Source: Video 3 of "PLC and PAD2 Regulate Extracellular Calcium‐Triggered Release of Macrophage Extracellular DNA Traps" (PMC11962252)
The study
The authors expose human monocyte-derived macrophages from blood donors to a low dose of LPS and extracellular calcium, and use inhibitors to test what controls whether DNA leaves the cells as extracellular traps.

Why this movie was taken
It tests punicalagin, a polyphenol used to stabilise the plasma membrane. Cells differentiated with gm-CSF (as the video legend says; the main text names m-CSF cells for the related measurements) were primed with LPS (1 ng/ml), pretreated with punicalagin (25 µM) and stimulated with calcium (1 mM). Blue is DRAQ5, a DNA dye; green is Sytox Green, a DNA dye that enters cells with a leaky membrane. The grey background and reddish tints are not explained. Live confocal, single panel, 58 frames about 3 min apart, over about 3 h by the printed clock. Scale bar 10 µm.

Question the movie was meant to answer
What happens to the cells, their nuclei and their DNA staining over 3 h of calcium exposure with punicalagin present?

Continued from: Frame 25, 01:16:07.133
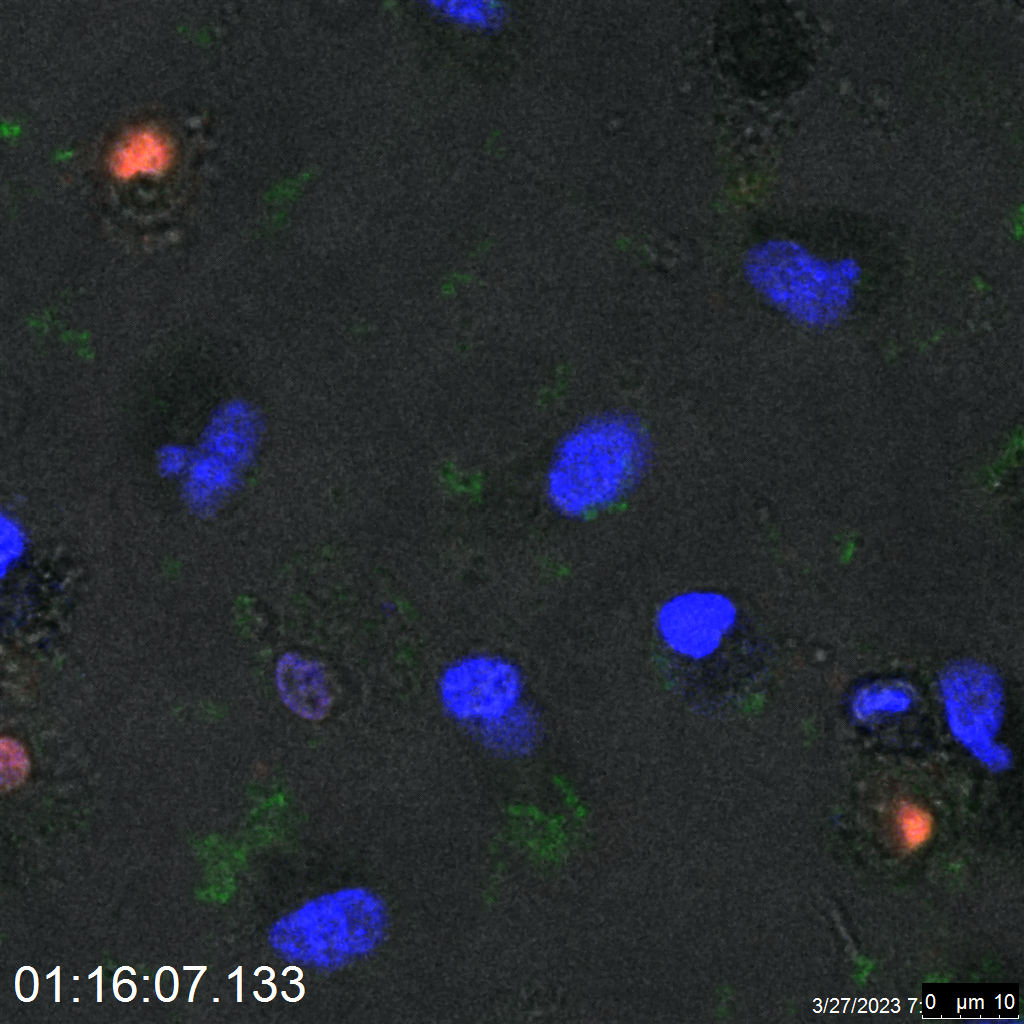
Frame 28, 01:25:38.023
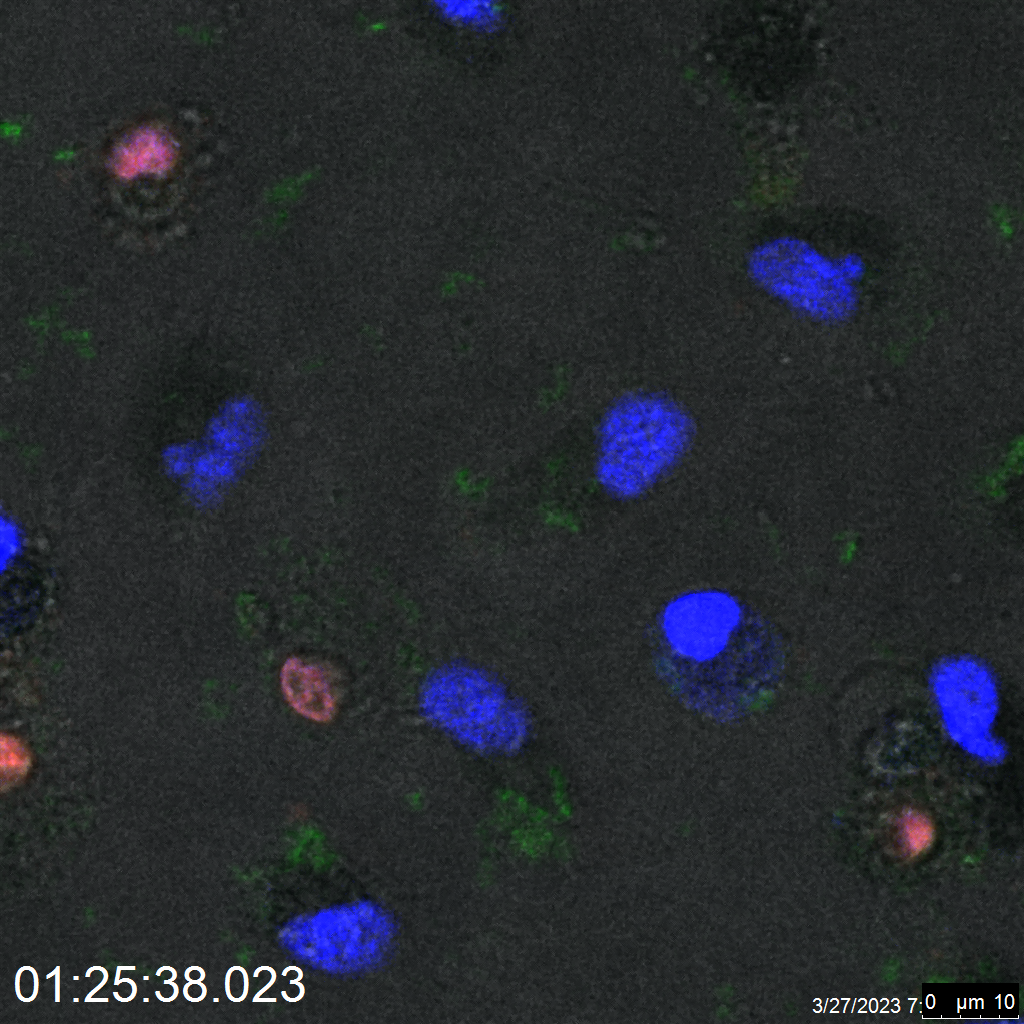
The cluster cell whose nucleus had beaded early now probably ruptures. It holds a shrinking, DRAQ5-bright remnant until 82 minutes, then loses it by 85, leaving granular debris beside a broad, pale, balloon-like outline. Swelling and membrane failure would explain this, although movement out of focus is possible. No Sytox-positive cloud follows.

The collapsed nucleus nearer the middle completes its dye exchange as a compact, bright-rimmed shell, so its chromatin stays confined. Exchange is not one-way: DRAQ5 partly returns in the isolated cell and the ghost, while the left-edge nucleus moves further toward the unassigned signal. These opposite shifts argue against a field-wide dye change.

The bright neighbour's dimmer lobe merges into one mottled oval by 79 minutes, so it was probably a fold, not a herniation. That cell dims and shifts position, so DRAQ5 flooding does not always lead promptly to collapse.

The heart-shaped nucleus stays smooth and bright while its cell body rounds up and gains DRAQ5, perhaps approaching failure. The central macrophage still crawls about 5 µm.

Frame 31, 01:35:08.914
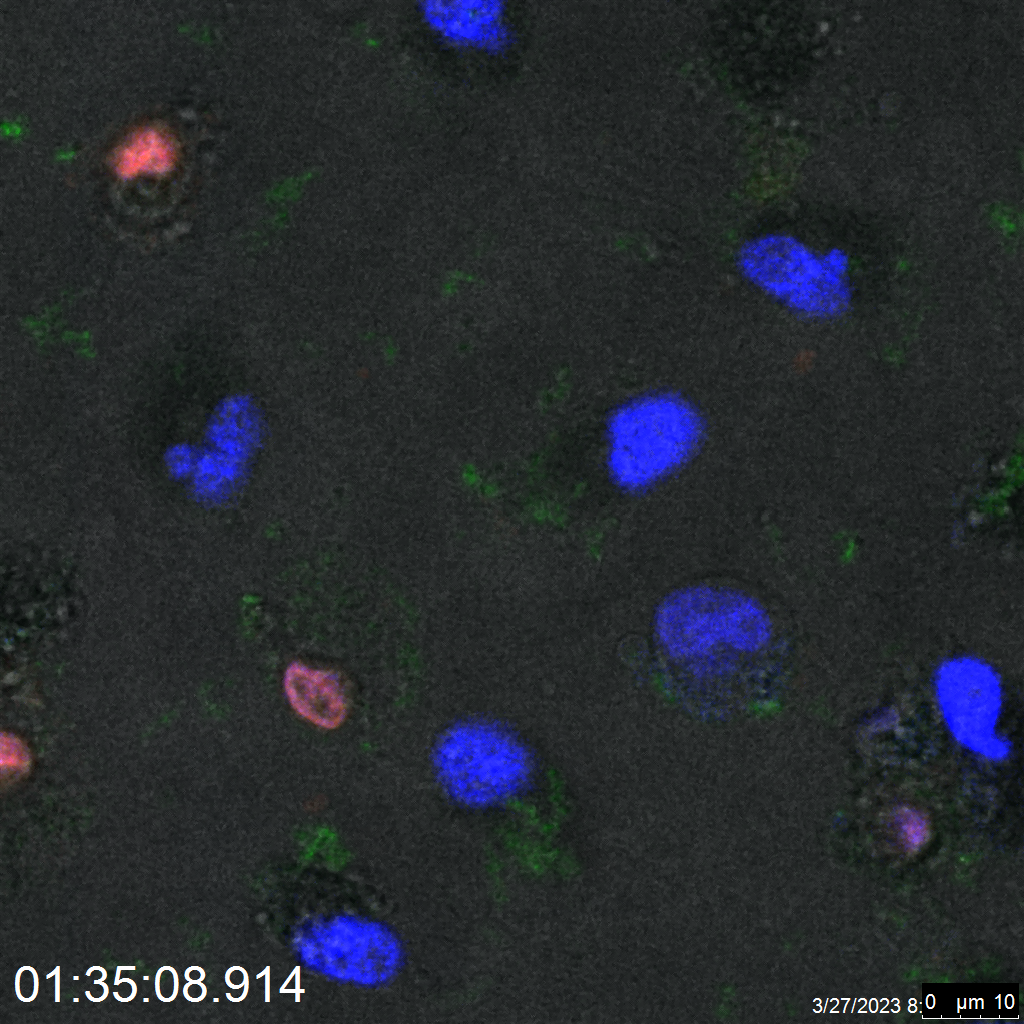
The cell with the dense, heart-shaped nucleus now appears to fail, but by swelling rather than further condensation. Its smooth, strongly DRAQ5-stained nucleus widens from about 8 to 12 µm by 32 minutes past the hour. Within the next three minutes it loses most of that stain yet stays broad, showing mottled chromatin and a kidney shape, while cytoplasmic DRAQ5 fades. Osmotic swelling followed by membrane or nuclear-envelope failure would fit, as could chromatin decondensation; flattening into the focal plane is an alternative. This supports the earlier hint of approaching failure. The unassigned signal has not appeared, and neither Sytox nor DRAQ5 spreads outward as a cloud.

Another bright nucleus, at the left edge, vanishes in the same last step, leaving granular material; rupture or exit from view could explain it. DRAQ5 partly returns in the ghost's center while the isolated cell shifts the other way, so this exchange remains reversible.

Meanwhile the central nucleus brightens and stays bright, possibly early injury, while the macrophage beside the bright-rimmed shell moves about 6 µm and its nucleus rounds up.

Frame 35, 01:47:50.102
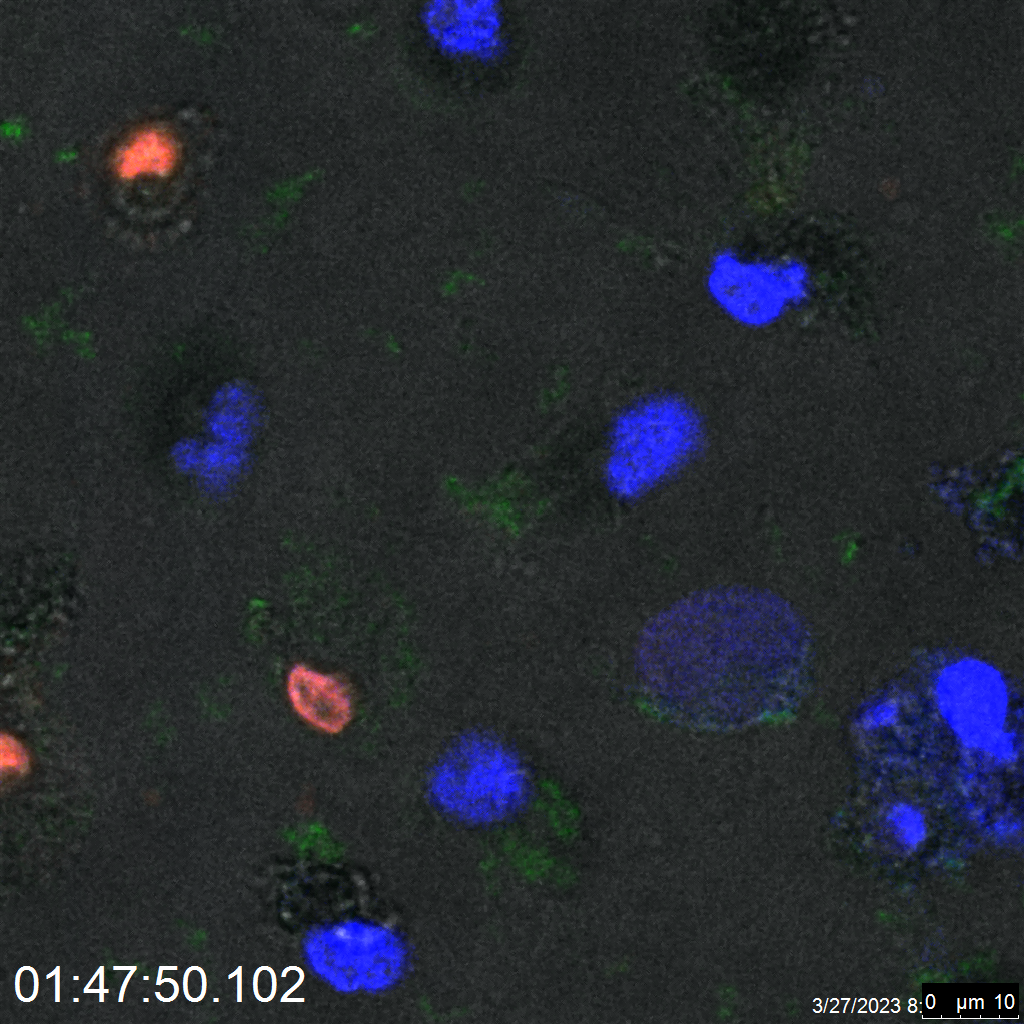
One macrophage now loosens its chromatin, yet the DNA stays confined. The kidney-shaped nucleus of the failing cell widens steadily from about 12 to 18 µm. Its mottling fades, and its indentation is still faintly visible at 44 minutes past the hour and gone by 47, leaving a nearly even oval that fills much of the cell's former footprint with a smooth edge. Total DRAQ5 falls about fourfold by 44, more than dilution alone allows, as a trace of the unassigned signal enters; dye is therefore also lost or displaced. Decondensation with osmotic swelling fits best, though flattening could add. In neutrophils, swelling chromatin tears the nuclear envelope and is then held by the plasma membrane until that bursts [PMC6138659]; which barrier holds here is unknown. No cloud escapes, as membrane stabilization by punicalagin would predict, but without an untreated control this is not proof.

Between 44 and 47 minutes, DRAQ5 floods the macrophage beside the cluster, its cytoplasm and the granular remains around it. The ghost's center switches back to DRAQ5 and the swollen oval regains about threefold, so a local change in dye supply is likelier than fresh DNA release.

The upper-right macrophage gains dense DRAQ5, a folded nucleus and coarse cytoplasm, possibly early injury. The central nucleus regains some mottling. The isolated cell's compact DNA takes on more of the unassigned signal.

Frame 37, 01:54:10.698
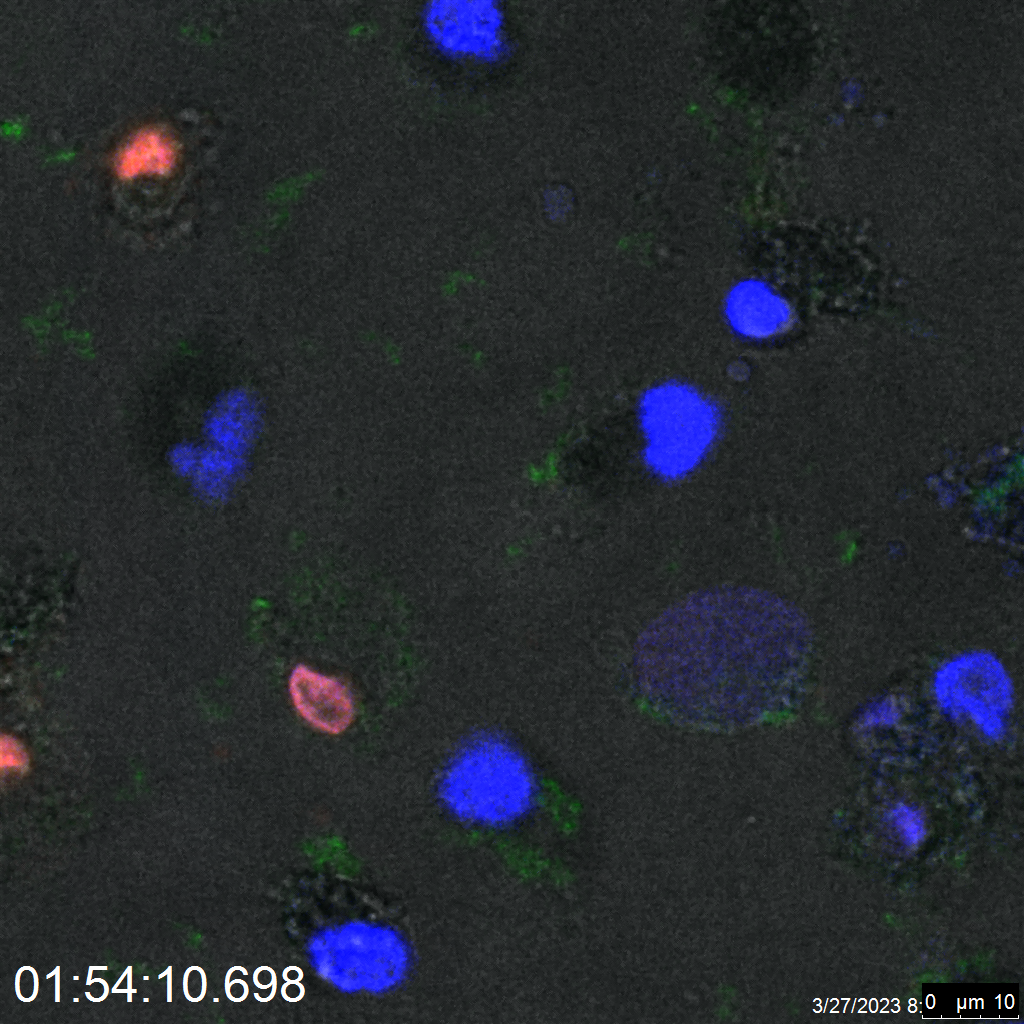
The macrophage beside the old cluster now follows DRAQ5 flooding with loss, as earlier failing cells did. The stain drains from its cytoplasm and from the granular remains around it within three minutes. By 1:54 its nucleus has dimmed and shows a paler center, so membrane failure with dye washout is likely, although no unassigned signal has entered it yet.

The upper-right macrophage changes nuclear shape. Its folded nucleus smooths into a bean by 51 minutes past the hour, then rounds into a bright body about 6-7 µm across, down from about 10, beside coarse, granular cytoplasm. Pyknosis could do this, but a nucleus tilting or rounding as the cell pulls in would look the same, so injury is not confirmed. Small, faintly DRAQ5-stained spheres appear nearby, probably shed vesicles or blebs; their source and DNA content are uncertain.

The central macrophage's nucleus again fills with even, intense DRAQ5 while moving 2-3 µm. It has not shrunk clearly, and easier dye entry may be an early sign of injury.

The swollen oval barely widens further and keeps its edge: loosened DNA is still held in. No macrophage casts a DNA cloud.

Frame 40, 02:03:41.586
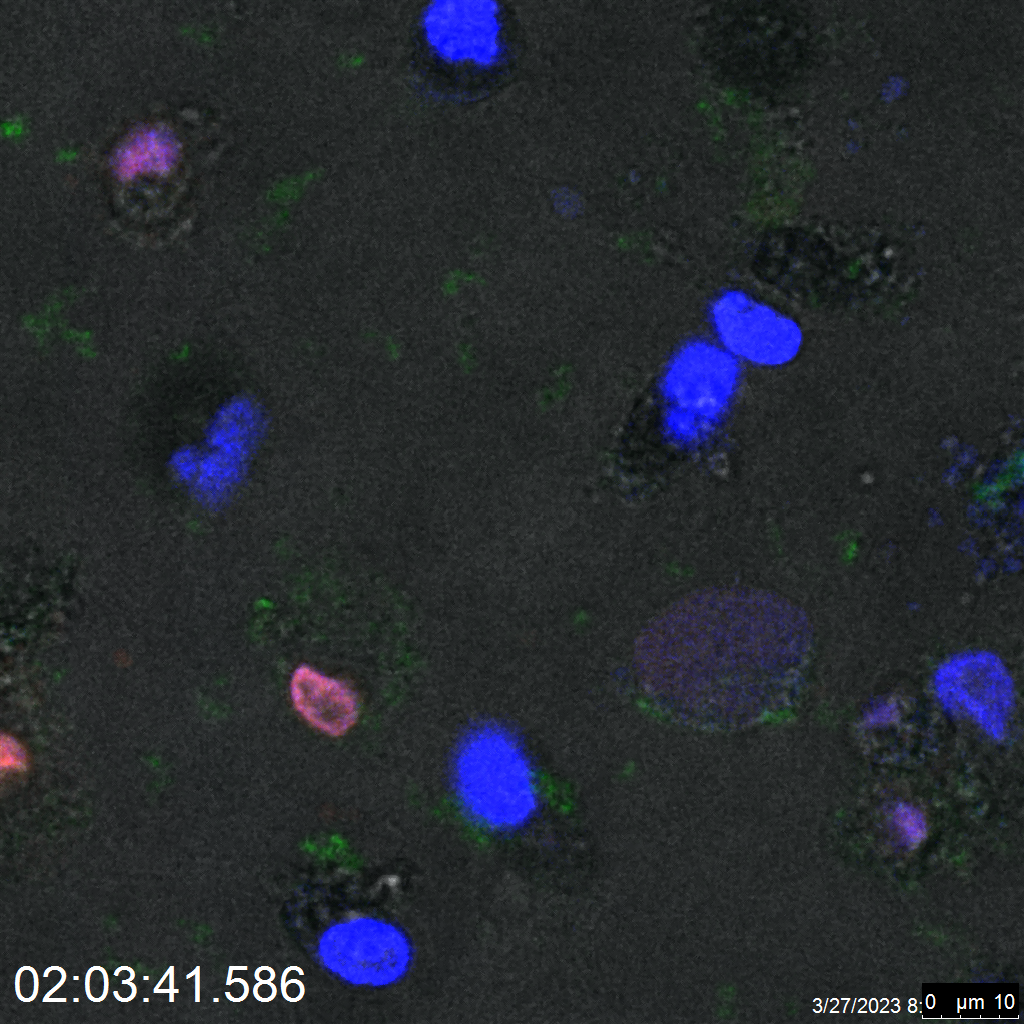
The swollen macrophage nucleus resumes the dye exchange seen in the compact dying nuclei. Its DRAQ5 fades and the unassigned signal rises through it until 2:00, with a slight reversal by 2:03, while its size, about 18 µm, and its smooth edge hold. Its loosened DNA has probably become reachable by the second stain, yet some barrier or the chromatin's own cohesion still holds it in.

The upper-right nucleus spreads from a rounded 6-7 µm body to an oval about 10 µm long by 2:00, with a small bump at one end, so its rounding was rotation or reversible deformation rather than lasting condensation. It moves clear of the granular cytoplasm and meets the central nucleus, so it may belong to a crawling cell.

The central cell looks more stressed. Refractile granules or vesicles now overlie its evenly DRAQ5-filled nucleus from 1:57, and by 2:03 its cytoplasm is coarse and edged with vesicles, suggesting blebbing. The nucleus of the macrophage beside the cluster keeps fading and takes on a trace of the unassigned signal, strengthening the case for leakage there. DRAQ5 partly returns in the isolated cell only in the last step. No DNA cloud appears.

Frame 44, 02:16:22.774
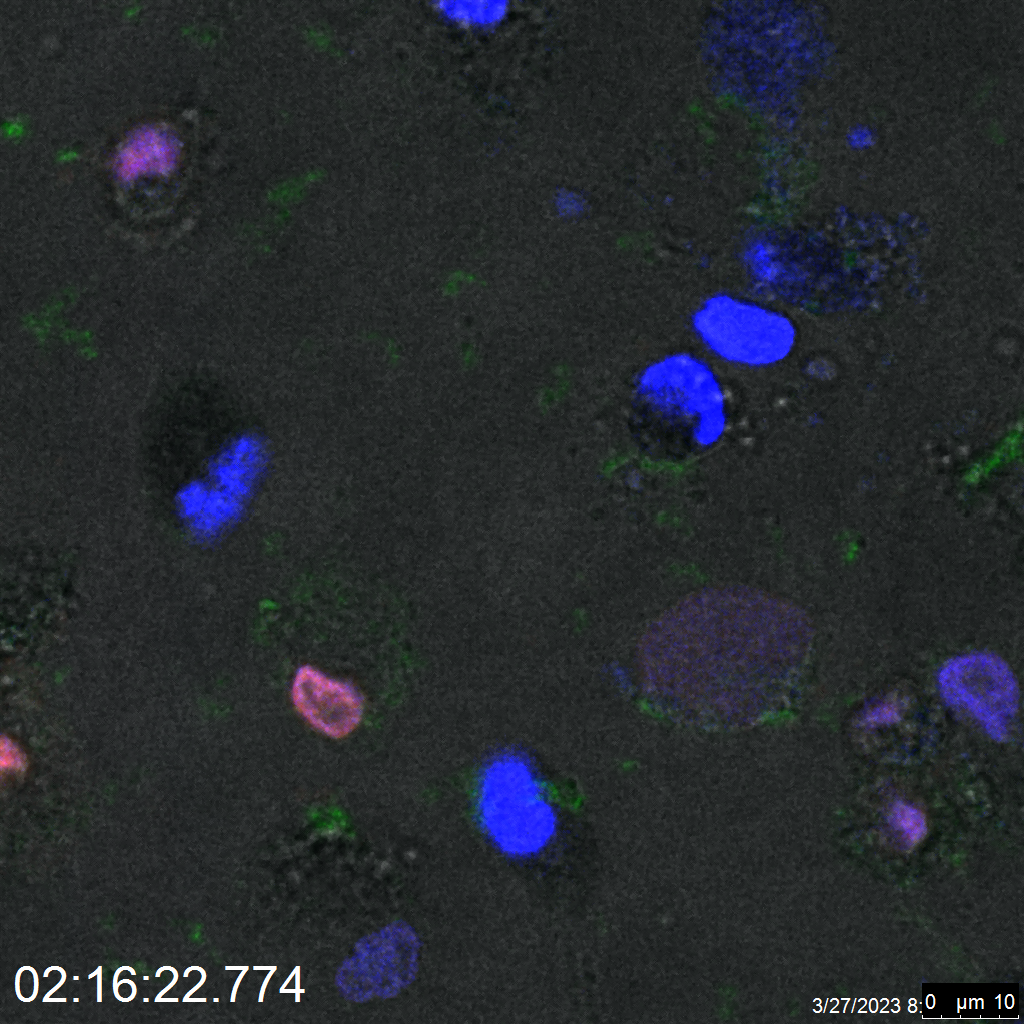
Two further macrophages, at the lower and top edges, now follow the DRAQ5-loss course without releasing their DNA. The lower-edge nucleus contracts between 2:03 and 2:13, turns mottled and dims, losing about two thirds of its DRAQ5 by 2:16 beside a spreading granular cytoplasm. In the top-edge cell, DRAQ5 floods the cytoplasm by 2:10; three minutes later the cytoplasm is empty and the nucleus smaller, and it then dims. Membrane failure with dye escape is likely in both, though Sytox enters neither visibly. The right-edge nucleus beside the old cluster dims more gradually, with a brighter rim and more of the unassigned signal, so it is undergoing the same exchange.

The central cell's nucleus becomes a smooth oval by 2:06, then a crescent around rounded cytoplasm; rounding and nearby vesicles suggest stress rather than chromatin breakup.

DRAQ5 spreads through the upper-right cell bodies from 2:10, perhaps on RNA or leaked DNA, and a compact stained mass lies in one of them by 2:16. It leaves the right-edge debris, so such staining can be transient. The swollen nucleus keeps its size and edge; its loosened DNA remains confined.

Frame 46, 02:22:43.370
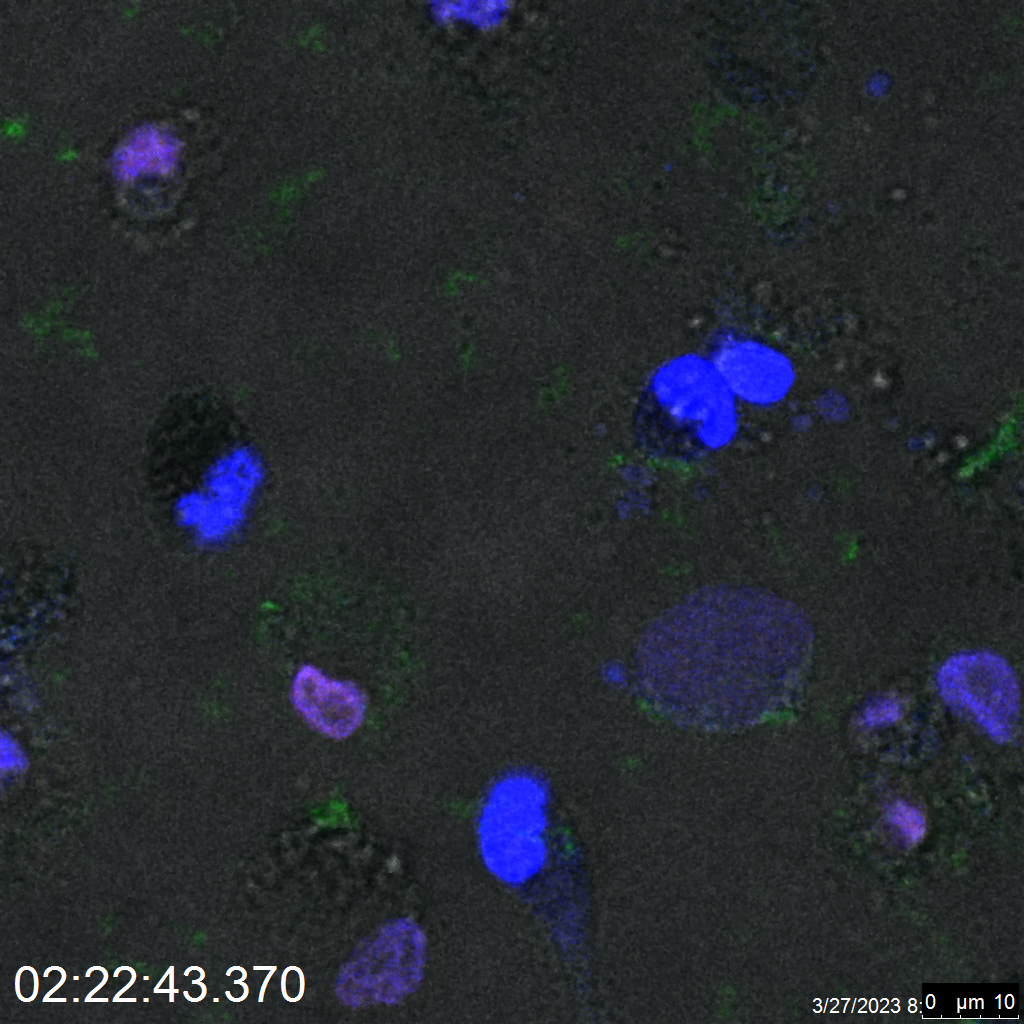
The injured macrophages in the upper right lose the DRAQ5 that had spread through their cell bodies. The topmost body fades by 2:19 and is nearly gone by 2:22. The one beside the oval nucleus changes more strikingly: its compact stained mass disperses by 2:19 into a diffuse body about 16 by 13 µm, which within three minutes leaves only granular debris and small spheres. This is the closest the movie has come to a dispersing nucleus. Rupture with loss of DNA, washout of dye and RNA, or movement out of focus are all possible; no Sytox signal or spreading strands mark a trap. The oval nucleus stays smooth and bright, moving 4-5 µm until it presses against the central nucleus, so it may be pulled by a live cell or by a collapsing one.

The dye exchange runs backward in several dead-looking nuclei: the swollen oval regains DRAQ5 by 2:19, then the left-edge nucleus and the bright-rimmed shell by 2:22. The lower-edge nucleus meanwhile gains the unassigned signal and a clearer rim, supporting membrane leakage there. The exchange therefore reports dye access or supply, not a fixed stage of death.

The lower-central macrophage extends a faintly stained tail as its nucleus shifts about 3 µm, either crawling or losing dye into its cytoplasm. No DNA cloud spreads between cells.

